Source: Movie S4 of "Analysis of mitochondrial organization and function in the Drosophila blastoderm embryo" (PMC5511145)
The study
The authors image mitochondria in living and fixed early Drosophila embryos, in which nuclei divide in a shared cytoplasm at the cortex. They study where mitochondria are, how they move, and what their ATP production does. Each nucleus with its surrounding cytoplasm is called a "syncytial cell".

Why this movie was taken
It is part of the description of mitochondria at different depths during nuclear cycle 12 (NC12), with no drug or RNAi treatment mentioned. The live embryo expresses Mito-GFP (green, mitochondria) and Histone2A-RFP (red, chromatin/nuclei). The large middle image is an apico-lateral confocal section through the nuclei; a companion movie shows a section above them. The top and right strips are orthogonal (depth) views of the same stack; coloured lines mark the section positions. The methods describe stacks of 30 optical sections of 1 µm. The printed clock runs from 0.0 to 13.5 min over 13 frames. Scale bars 10 µm.

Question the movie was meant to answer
How are mitochondria distributed around the nuclei and along the depth of the embryo during NC12, and does this change with time?

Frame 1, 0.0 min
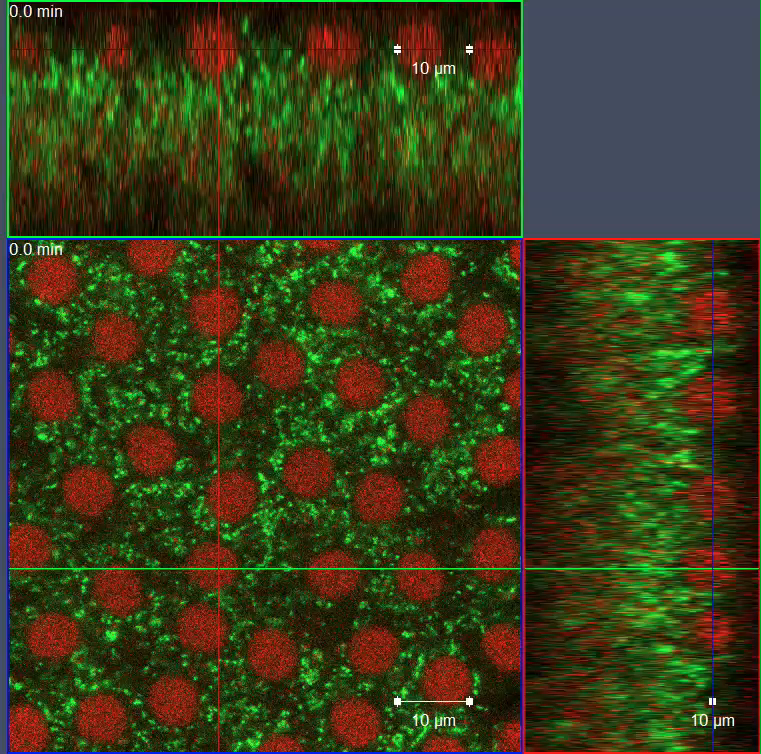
This embryo is a syncytium: nuclei share one cytoplasm beneath the plasma membrane, and each organises its own territory, or "syncytial cell", through centrosomes, microtubules and actin without a complete membrane around it. From other work, centrosomes sit apical to interphase nuclei and microtubules run down past them, giving kinesin and dynein tracks along which to position maternally supplied mitochondria. The movie asks whether that positioning changes, around the nuclei and in depth, as NC12 runs through its short cycle.

The nuclei are now in interphase: Histone2A-RFP fills smooth, round nuclei about 7 µm across, with no condensed chromosomes, and neighbours are all at the same stage, as expected where cell-cycle regulators act through shared cytoplasm. Mito-GFP marks small puncta and short clumps that stay outside the nuclei and fill the cytoplasm between them unevenly, some nuclei having dense clusters alongside and others almost none. In depth, the nuclei lie in a row near the surface while most mitochondria occupy a thick layer starting at about their basal side, with only sparse extensions up between them. So mitochondria are already polarised basally. The fading deeper still may partly reflect light scattered by yolk, so it does not establish where the mitochondrial layer ends.

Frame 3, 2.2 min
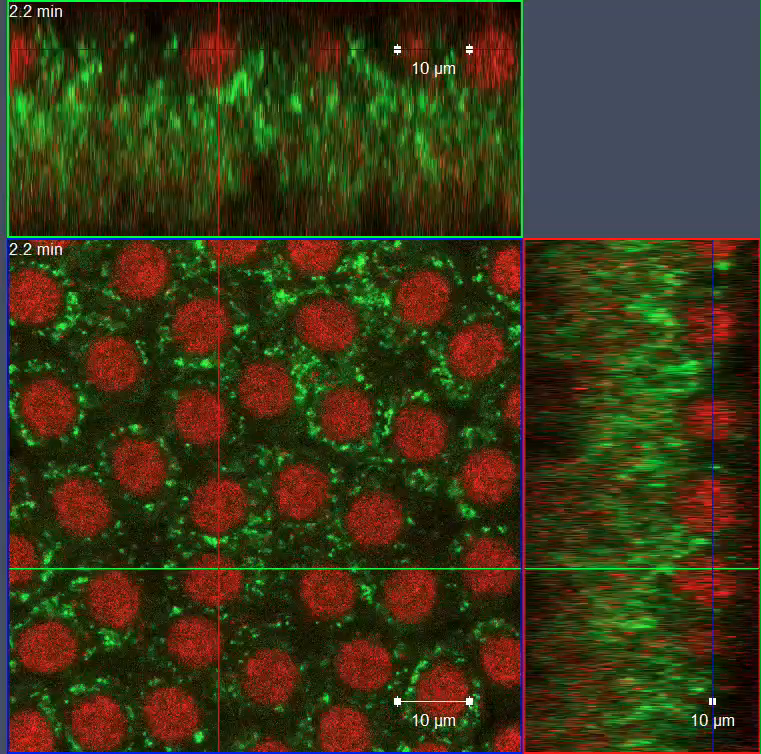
The interphase nuclei are growing while the mitochondria around them sort into separate syncytial territories. Nuclear diameter rises from about 7 to nearly 8 µm with Histone2A-RFP still diffuse, so this is interphase swelling, probably by nuclear import, rather than chromosome condensation.

Over the same two minutes, Mito-GFP thins from the cytoplasm midway between nuclei and remains as clumps and partial rims close to many of them, leaving mitochondria-poor gaps between neighbours. Growing microtubule arrays around each nucleus probably draw mitochondria inward along their tracks, though some may instead have left this plane. Loss is more likely to be redistribution than mitochondrial destruction at this speed, and a small focus shift could contribute.

In depth, the main mitochondrial pool stays basal, with some strands rising beside nuclei, so the basal polarity persists. The nuclei also drift together by 2–3 µm, suggesting bulk movement of the cortex; this alone would not create perinuclear rims.

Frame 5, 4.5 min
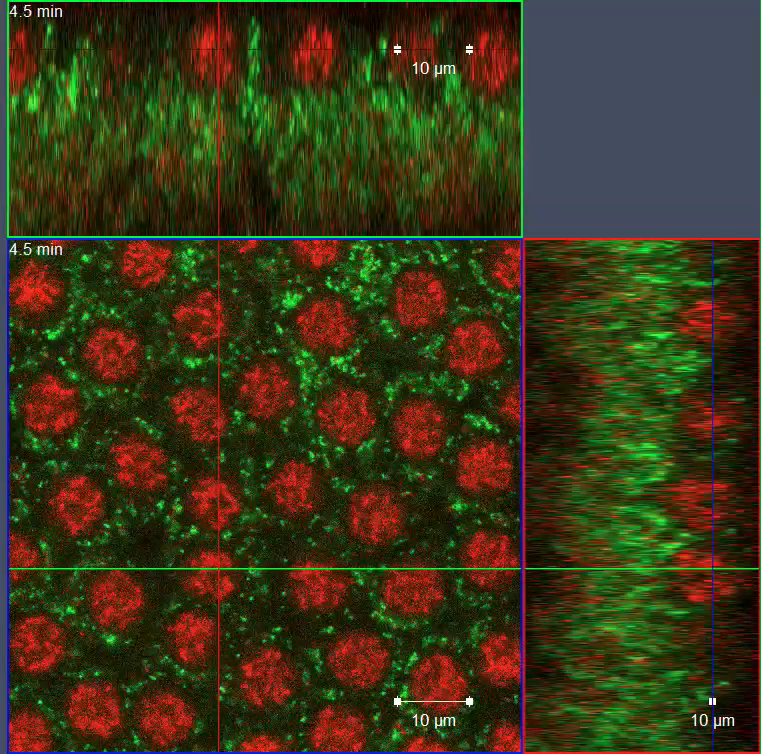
The syncytial nuclei have entered mitotic prophase: Histone2A-RFP, which filled them almost evenly at 2.2 min and was only faintly mottled at 3.4 min, is now resolved into coarse threads and clumps separated by darker nucleoplasm. Condensation has therefore mostly become visible in about a minute, and almost together across the field, as expected if rising Cdk1 activity spreads through shared cytoplasm and drives condensin. Chromatin still fills rounded outlines about 8 µm across, with no metaphase plates, so the chromosomes have not yet congressed.

The perinuclear mitochondrial rims loosen over the same interval. Mito-GFP is now more in scattered small puncta between nuclei, with only some clusters remaining, so the sorting into territories I described earlier was partial and short-lived. Centrosomal microtubule remodelling before spindle assembly may release or shift mitochondria, but microtubules are not labelled here. In depth, the dense pool stays basal, with strands reaching up between nuclei; mitotic entry has not brought a wholesale apical shift.

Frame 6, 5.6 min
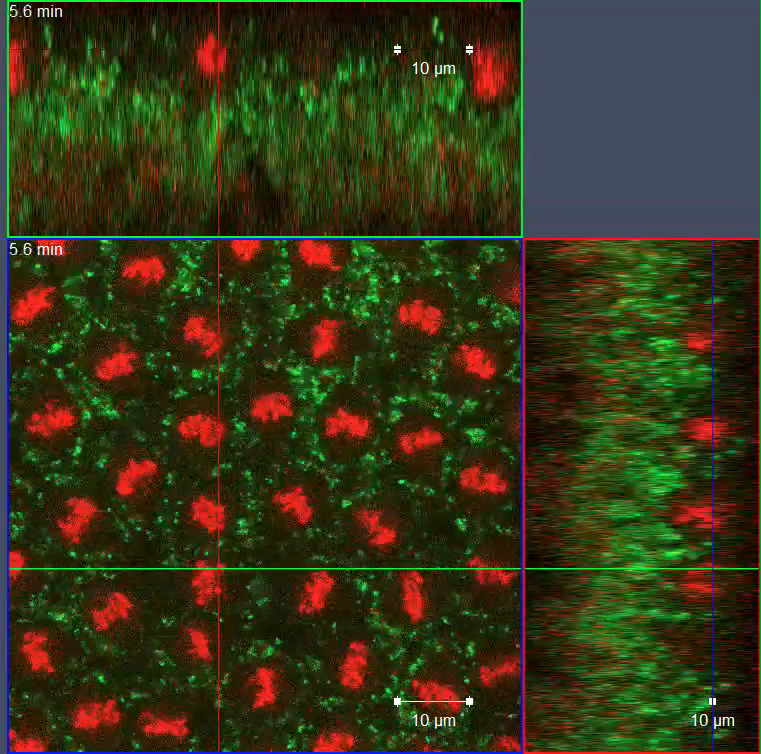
The syncytial nuclei have gone from prophase to late prometaphase or early metaphase in about a minute. The Histone2A-RFP threads that filled 8 µm nuclei are now compact, bent bars roughly 6 by 3 µm, so the chromosomes are congressing, though many plates are still ragged. Because most plates appear edge-on, the spindles must lie largely parallel to the surface, as is known for these cortical divisions. No sister sets have separated.

Mito-GFP does not move into the space the chromatin vacated: mitochondria-poor zones persist around the plates. In fly embryos, mitosis is semi-closed, and membranes surrounding the spindle probably help exclude organelles. Outside these zones, mitochondria are spread more evenly as small puncta, though some clusters persist, extending the loosening seen in prophase. In depth, the main pool stays basal. A tall apical strand has gone from one depth section, but puncta remain apically elsewhere, and this could be local movement out of that section rather than general retreat.

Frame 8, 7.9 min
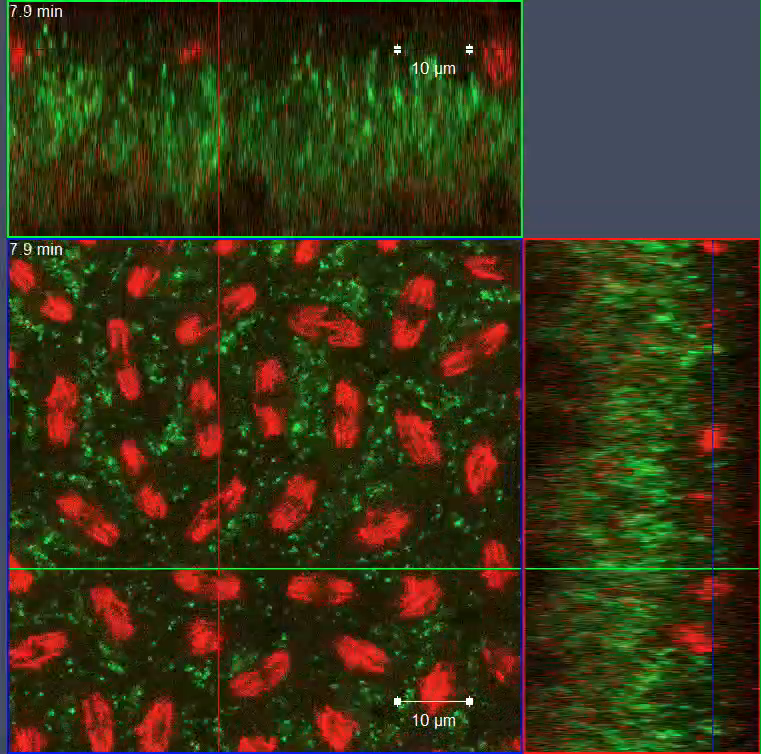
The syncytial spindles are now in anaphase. Chromosomes were still compact, ragged plates at 6.7 min, so sister chromatids separated within the following 1.2 min, probably as APC/C activation released separase to cut cohesin. Histone2A-RFP now shows paired masses, the furthest apart by about 6–9 µm, some still joined by trailing chromosome arms. Others form hollow ellipses whose sister sets have barely parted. The more separated pairs cluster on one side of the field, so anaphase is nearly but not perfectly synchronous, consistent with a mitotic wave crossing shared cytoplasm.

Mitochondria do not follow the chromosomes: Mito-GFP puncta and clusters remain between spindles and are largely absent from the space opening between sister sets. This supports continued exclusion from the spindle, whether by its membranes or by dense microtubules, neither labelled here. In depth, the main mitochondrial pool remains basal to the chromosomes, so segregation proceeds without a large vertical redistribution. Chromatin shrinking in some depth sections probably reflects sisters moving out of those planes.

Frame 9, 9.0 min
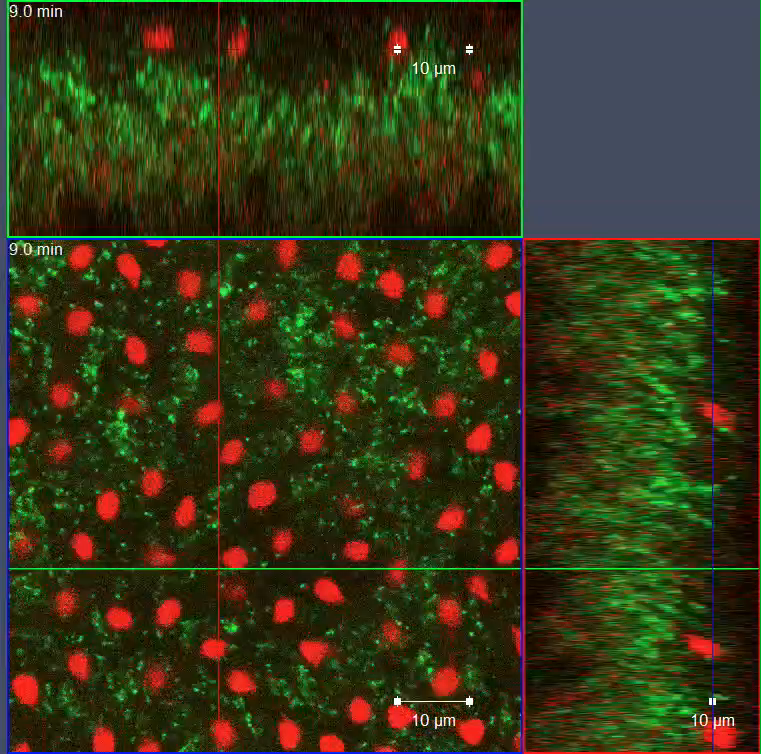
The embryo has completed chromosome segregation and reached telophase: each paired mass at 7.9 min has resolved into separate, compact chromatin bodies, 3–4 µm across, with no trailing arms. The field now holds nearly twice as many bodies. Carrying the anaphase spindle axes forward puts sisters about 9–10 µm apart, so spindle elongation has spaced them almost like unrelated neighbours. The spread of anaphase stages has also closed.

The whole cortical array is also moving: spindles and mitochondria have shifted together by about 6 µm, toward the side of the field where anaphase was more advanced. In other work, nuclei move toward the poles after anaphase onset, with newly formed actomyosin borders proposed to pull tissue away from the wavefront (PMC8641897); that probably happens here.

Mito-GFP therefore lies over former spindle positions mainly because the cortex has moved. Between identifiable sisters, mitochondria remain sparse, while cytoplasm between non-sisters is richer, so the spindle midzone probably still excludes them. The chromatin bodies lie about 1 µm nearer the surface on average, but most mitochondria remain basal to them.

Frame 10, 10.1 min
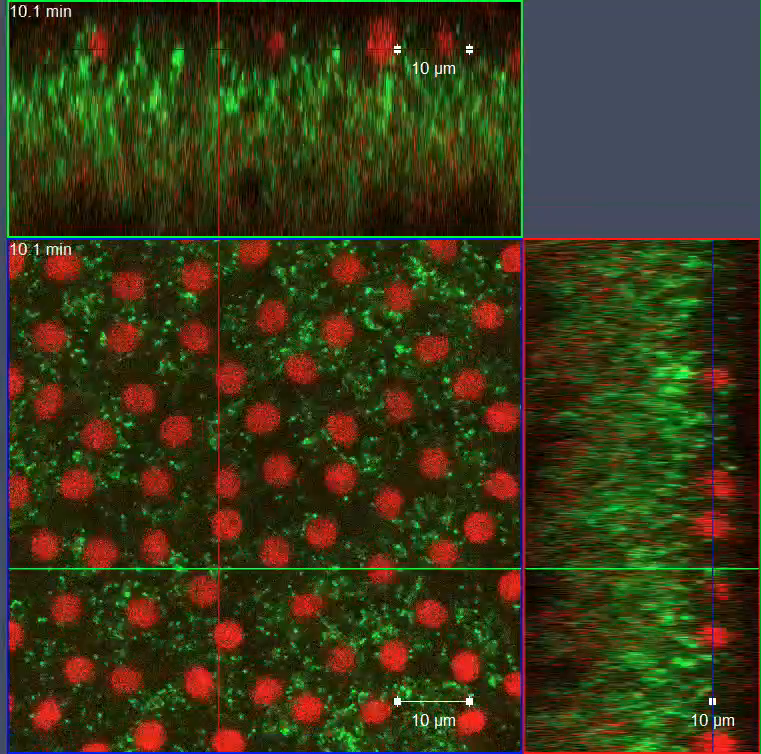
The embryo has left mitosis, and its daughter nuclei are now in early NC13 interphase. Histone2A-RFP has changed from compact, angular bodies into dimmer, grainy discs about 4–5 µm across, so chromatin is decondensing and nuclei are rounding within about a minute. Falling Cdk1 activity probably allows envelope reassembly and nuclear import, which drive this swelling. A few nuclei toward one corner, on the side where anaphase lagged, remain brighter and more compact, suggesting that mitotic exit is slightly staggered.

The cortical movement seen in telophase has sped up: nuclei travel together by about 9 µm in this minute, making about 15 µm since anaphase, still toward the side that divided first. The mitochondria go with them, so they ride in the same moving cytoplasm.

Mito-GFP remains patchy, and the patchiness has a pattern: gaps between sister nuclei are still dark, while cytoplasm between non-sister neighbours holds several times more mitochondria. Persisting midzone material, or slow lateral spread of mitochondria, could keep these gaps empty. In depth, the nuclei again share a level, and the apical edge of the mitochondrial layer lies about 1 µm nearer the surface than in anaphase, as the nuclei do, so the main pool stays basal to them.

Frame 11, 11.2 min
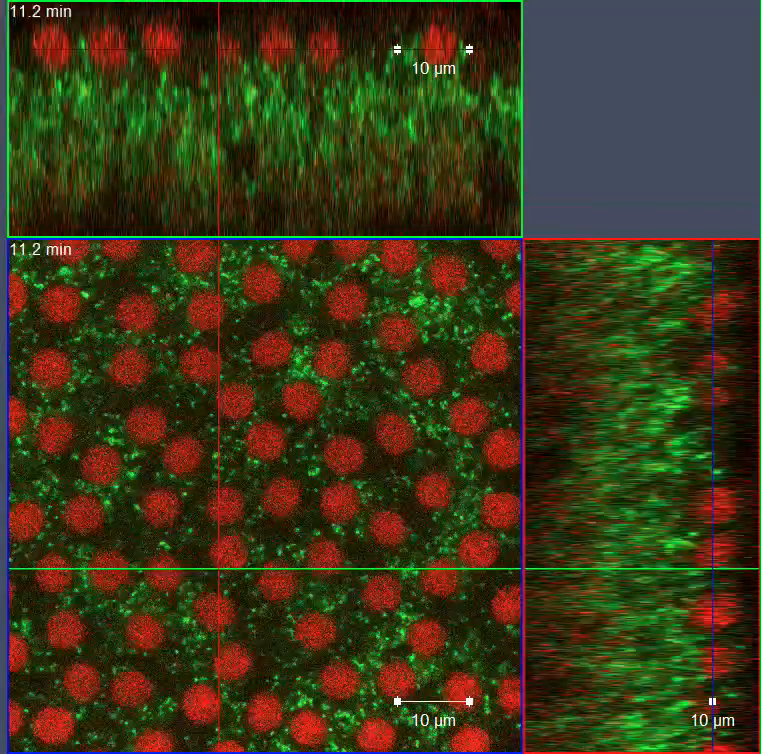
The NC13 daughter nuclei are swelling quickly: they widen from about 4.7 to 5.7 µm in a minute, close to a doubling of volume if they are near-spherical. Histone2A-RFP becomes dimmer and more even, as expected when decondensing chromatin spreads through nuclei enlarged by import. The few compact, brighter nuclei near one corner now match their neighbours, so the stagger in mitotic exit has largely closed.

The cortical movement has reversed: having travelled about 15 µm between anaphase and 10.1 min, nuclei now come back together by about 4.3 µm at one side of the field and 2.8 µm at the other, so their spacing shortens along that direction. This matches the collective out-and-back motion described after mitosis in other fly embryos (PMC8641897), where actomyosin tension is the proposed driver. Mito-GFP moves back by nearly the same distance, so mitochondria share the bulk flow.

Mitochondria now lie slightly closer to nuclei, but the rims are weak and partial. Gaps between sister nuclei remain almost empty, while non-sister gaps are well filled, so the division axis is still written into the mitochondrial pattern. In depth, the main pool still lies just basal to the nuclei; the drift brings different nuclei into the depth sections, so fewer apical strands there need not mean retreat.

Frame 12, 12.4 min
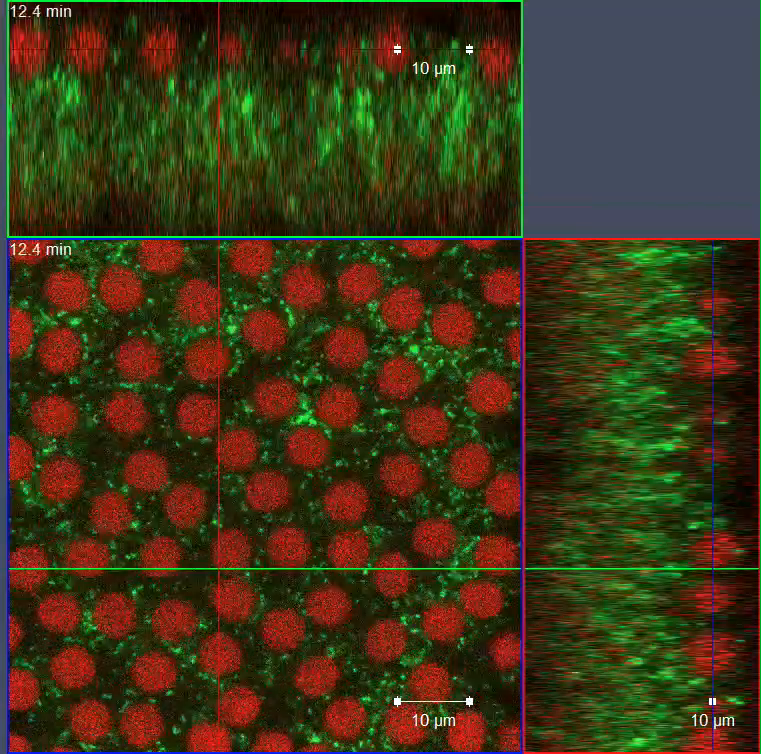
The NC13 nuclei keep swelling, but more slowly: they widen by about half a micron to roughly 6 µm, against a full micron in the preceding minute. Histone2A-RFP stays diffuse, so this is still interphase growth, and decelerating import is probably the reason.

The return flow of the cortex is now stronger. The nuclei move together by about 6–7 µm, faster and more evenly than in the preceding minute but still slower than the outward movement, so the packing of neighbours is preserved. Mitochondria move with them: the bright Mito-GFP cluster lodged among three nuclei travels the same distance and stays among them. This supports shared bulk flow, perhaps driven by cortical actomyosin, for the large displacement.

Against that moving background, mitochondria are gathering beside the new nuclei: Mito-GFP is about twice as frequent within 1–2 µm of the envelope as further out, giving partial rims like those in NC12 interphase. Growing microtubule arrays probably draw them in. Gaps between sister nuclei remain nearly empty, so they have not refilled from neighbouring cytoplasm. In depth, the main pool stays basal; brighter columns and apical puncta appear in one section, but the flow has carried different cytoplasm into it.

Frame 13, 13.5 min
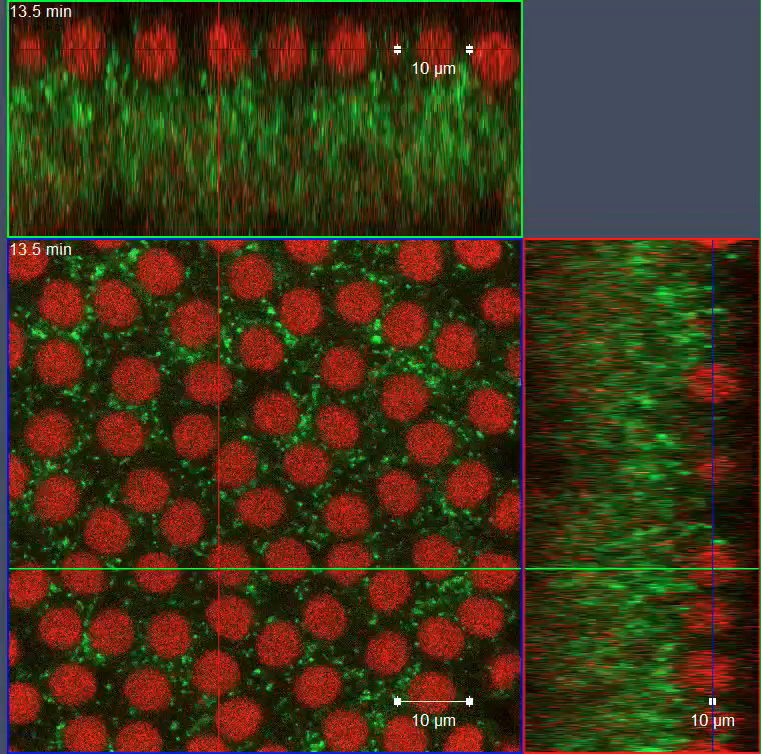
The NC13 nuclei are still in interphase growth, widening by a further 0.3–0.4 µm with Histone2A-RFP diffuse, so there is no sign yet of condensation for the next mitosis. The cortical return is subsiding: nuclei move together by about 2–3 µm in the same direction, well under half the preceding step, and keep their neighbours. In all they have come back about 12 of the 15 µm travelled after anaphase.

Mitochondria also rearrange locally. Mito-GFP is now at its most perinuclear in NC13, about twice as frequent or more beside nuclei as further out, and the intervening cytoplasm has thinned, repeating the NC12 interphase pattern. The cluster among three nuclei travels with them but becomes looser and dimmer. Bulk flow alone explains neither change; microtubule transport, or small shifts through the section plane, probably adds to it. Sister nuclei still have dark gaps between them, so the mark left by the spindle outlasts mitosis by several minutes.

In depth, a fuller row of nuclei has drifted into one section, with the dense mitochondrial layer still just basal to it. The basal polarity therefore lasts from NC12 through mitosis into NC13, while mitochondrial distribution around nuclei changes.

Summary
The embryo is a syncytium: nuclei share one cytoplasm, yet each organises a local territory, probably through centrosomal microtubules (not labelled here). Maternally supplied mitochondria lie mostly basal to a near-surface row of nuclei. From 0.0 to 2.2 min, NC12 interphase nuclei swelled and mitochondria gathered into partial perinuclear rims. Chromatin visibly condensed by 4.5 min as the rims loosened. Chromosomes formed ragged plates by 5.6 min, separated by 7.9 min and reached telophase by 9.0 min, nearly synchronously, consistent with a mitotic signal spreading through shared cytoplasm. From anaphase to 10.1 min the cortical array, nuclei and mitochondria together, moved about 15 µm toward the side that divided first, fastest between 9.0 and 10.1 min; it then reversed and came back about 12 µm by 13.5 min. NC13 nuclei formed by 10.1 min and swelled from about 4.7 to nearly 6.5 µm as mitochondria again gathered beside them, except between sisters, where the gaps stayed almost empty. Throughout, the main mitochondrial pool stayed basal.

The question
The movie answers partly. In depth, mitochondria are dense just basal to the nuclei at every stage, and the companion movie of the same stack shows them sparse above the nuclei throughout. The layer's apical edge moves only 1–2 µm, roughly with the nuclei: deeper by 4.5 min, nearer the surface at 10.1 min, deeper again by 13.5 min. Signal loss in deeper cytoplasm leaves the lower limit uncertain. Around nuclei, distribution follows the cycle: partial rims at 2.2 min, lost by 4.5 min, excluded from spindle zones at 5.6–7.9 min, weakly perinuclear at 11.2 min and clearly so by 12.4–13.5 min. Bright mitochondria at the section level cover about 15% of the area at 0.0 min, 7% at 4.5 min, 5% at 7.9 min, 8% at 11.2 min and 5% at 13.5 min. Because the section is fixed while nuclei shift about 1 µm in depth, part of this could be focus. Early NC12 is not shown, and the last frames are NC13.

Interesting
First, the spindle leaves a lasting mark: from 9.0 to 13.5 min, space between sister nuclei holds about 2–3% bright mitochondria, against 9–14% between non-sisters equally far apart. Exclusion is well supported, its cause a guess. In other work, endoplasmic reticulum concentrates at the telophase midzone (PMC4331435), and this paper's Movie S1 shows little lateral spread of mitochondria, so a barrier, slow refilling or both could explain it. Imaging membrane and tubulin markers, with acute microtubule depolymerisation after anaphase, would separate them.

Second, the cortex goes out and back after anaphase, carrying mitochondria. The motion is well supported; its driver is not visible. Other embryos show a similar excursion, fast outward and slower on return, attributed to actomyosin tension behind the mitotic wave (PMC8641897). Tracking mitochondria and inert beads with and without Rho-kinase inhibition would test the driver and whether mitochondria are simply carried.

Third, mitochondria are patchy at nuclear level, so neighbouring territories may hold different local supplies. This paper's Movie S2, whose legend reports equal distribution of photoactivated mitochondria between daughters, suggests division itself need not add to that inequality. Photoactivating a rich and a poor territory in one embryo would show whether differences persist, or whether the basal pool evens them out.

